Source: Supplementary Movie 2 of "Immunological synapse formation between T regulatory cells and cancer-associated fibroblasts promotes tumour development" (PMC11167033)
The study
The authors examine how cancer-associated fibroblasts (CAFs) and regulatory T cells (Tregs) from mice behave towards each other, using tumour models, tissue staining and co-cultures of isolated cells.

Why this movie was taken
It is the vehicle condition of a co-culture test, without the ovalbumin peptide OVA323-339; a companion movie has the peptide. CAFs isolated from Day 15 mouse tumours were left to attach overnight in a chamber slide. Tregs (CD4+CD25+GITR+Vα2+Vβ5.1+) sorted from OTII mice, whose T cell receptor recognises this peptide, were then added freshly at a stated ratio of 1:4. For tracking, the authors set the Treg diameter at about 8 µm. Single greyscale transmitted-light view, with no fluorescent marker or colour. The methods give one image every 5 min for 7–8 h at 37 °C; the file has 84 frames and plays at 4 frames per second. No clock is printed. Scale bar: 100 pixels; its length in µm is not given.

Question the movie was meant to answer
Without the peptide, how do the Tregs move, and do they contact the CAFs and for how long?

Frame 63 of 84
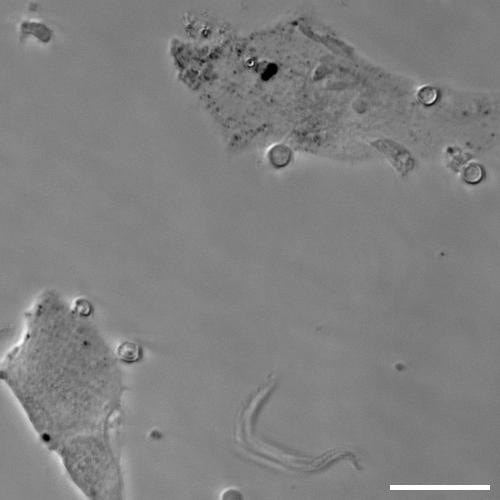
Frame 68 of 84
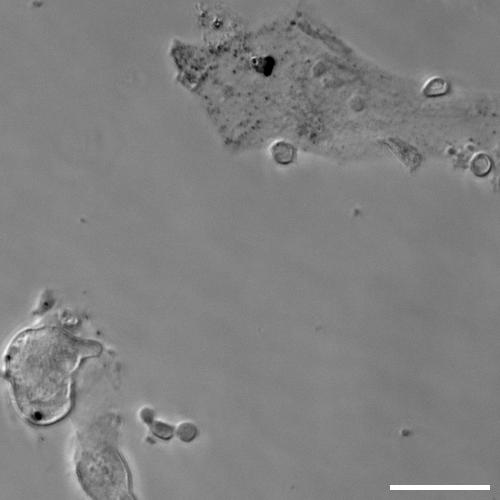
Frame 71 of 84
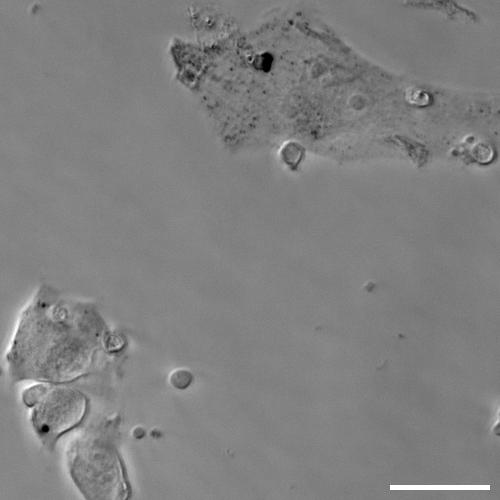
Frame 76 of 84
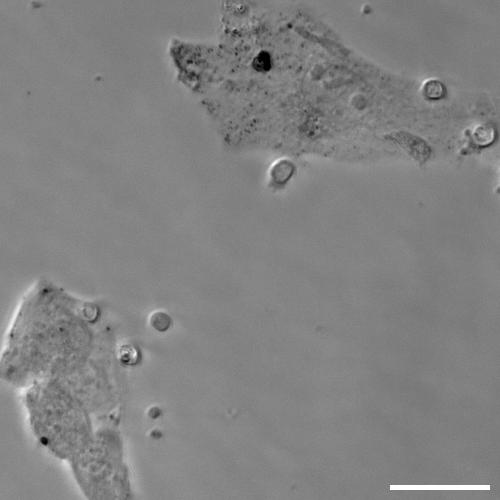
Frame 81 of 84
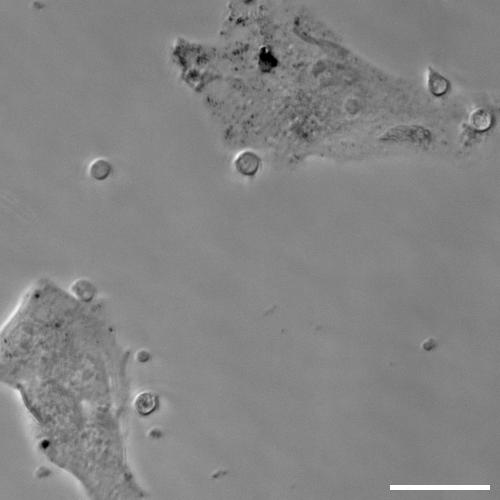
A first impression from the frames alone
Upper daughter refills her mother's stranded tip and regains much of the old outline within about 10-15 min. Seen: the retracting cell leaves a tip and granular residue (frames 65-68). By frame 69 the tip is swollen and joined to the body, and by 71-72 the upper daughter's pointed corner and straight side match the mother's, with dark granules near the same corner. Known: retained adhesions and retraction fibres can guide post-mitotic respreading. Inference: cytoplasm flows back into a remnant that never fully disconnected, which is faster than building a new lamella. The swelling of the remnant before spreading is the unusual part.

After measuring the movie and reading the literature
Daughter cell refills its mother's left-behind tip
When two tumour fibroblasts pulled in to divide, each left a tip stuck to the glass, and a daughter reoccupied it within about 5-35 minutes, a clear example of the known way daughters reuse their mother's footprint.

A cell on glass usually rounds up to divide, but its old edges can stay pinned by thin fibres. Three fibroblast divisions were noticed in the two live movies. Two left a tip behind, and a daughter reoccupied both (2 of 2). The third barely retracted and tests nothing.

What could not be shown comes first. Flow of cytoplasm through a thread cannot be tested here: there is no dye, frames are 5 min apart, and the thread is unresolved at 67-68. The claim that most of the old outline returns is weak in this movie. Overlap with the mother is 0.74 at frame 71, against 0.71 for a body swollen equally in all directions, and 0.80 against 0.70 at 73. New ground is covered in the same frames, so a speed advantage over a new lamella is not supported.

What is seen is clear. At frames 64-66 the upper edge of a flat, polygonal fibroblast pulls away, leaving a dark pointed tip on a strand. The body furrows at 68-69. The tip's dark area rises from 251 to 452 px in that frame, then falls as the area flattens. By 70-71 tip and body share one outline. A granule in the tip stays within about 7 px from 64 to 72, and another left on the right is also absorbed. The daughter covers all of the traced tip at 69 and 71; equal swelling would cover 0 and 3%. That test was chosen after the outline test had failed.

Movie 1, with peptide, has the second case. A tail becomes beads on a thread at 29-36, the cell divides at 34-35, and the lower daughter refills the tail by 37-42. Tail overlap is 0.62 against 0.25 for equal swelling. Peptide-free conditions are thus not needed. Movie 3 is a stained contact without a division.

The best explanation, inferred, is an anchored remnant held by retraction fibres and reoccupied after the furrow. A broken fibre with later fusion, or a bleb lying over the tip, is not excluded. A Treg is nearby in both cases, so its role is untested.

The source paper does not discuss fibroblast division. The principle is published: daughters respread along retraction fibres into the mother's footprint and reuse the retained integrin anchors. What is left as new is small: mouse tumour fibroblasts, and one large tip that swells as it rejoins.

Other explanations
1. Fibre broke, and the daughter then met and fused with or covered a loose fragment: about 10%. For: no strand resolved at 67-68. Against: fixed tip, joined by 69; thread persists in Movie 1.
2. Bleb or lamella lying over the tip, not refilling it: about 25% for the swelling detail, compatible with the main account. For: sister cell rounded or blebbing at 69; swelling is one frame and falls back by 71. Against: granule stays within the bulb.
3. Tip is another cell or debris: under 3%; continuous with the mother at 63-64 and holds her granule.
4. Spreading equally in all directions: explains most outline overlap at 69-71 in this movie, but not the tip, nor the Movie 1 tail.
5. Neighbouring Treg causes it: about 3%. A Treg is near the tip in 2 of 2 cases, so there is no Treg-free control; untested.

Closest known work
Nearest: PMC7614879 (opened), Ganguli 2023. Same: daughters respread along retraction fibres to re-occupy the mother's interphase footprint, in brightfield, on a 10-min scale; RasV12 severs fibres and daughters escape it. Differs: MCF10A cells; no swelling stranded tip in the passages read. Left as new: mouse CAFs, and a large tip that swells as it rejoins.
PMC10920918 (opened): respreading daughters convert alphaV-beta5 anchors of mitotic retraction fibres into focal adhesions. Same: re-use of retained anchors. Differs: molecular, C2C12 cells.
PMC7619237 (opened): isomorphic division keeps interphase shape. Differs: here the body retracts.
PMC3763371 (opened): rounding and respreading in general only.
PMC10104879: abstract seen in search only. Mali 2010 and Lock 2018 are cited in opened papers but not opened; Dix 2018 and Cramer & Mitchison are recalled, searched by title and not found.

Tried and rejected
Texture segmentation swallowed halo and residue, so outlines were hand-traced with 3-px jitter; tracing was not blind. Line kymograph too halo-dominated to judge the tether. Drift from the upper CAF rejected because it changes shape; static debris used, excluding frames where other objects enter the window. Main-movie neck darkness confounded by halo. Whole-outline overlap came out against the first claim and was replaced by a tip-specific test, chosen after seeing that result.

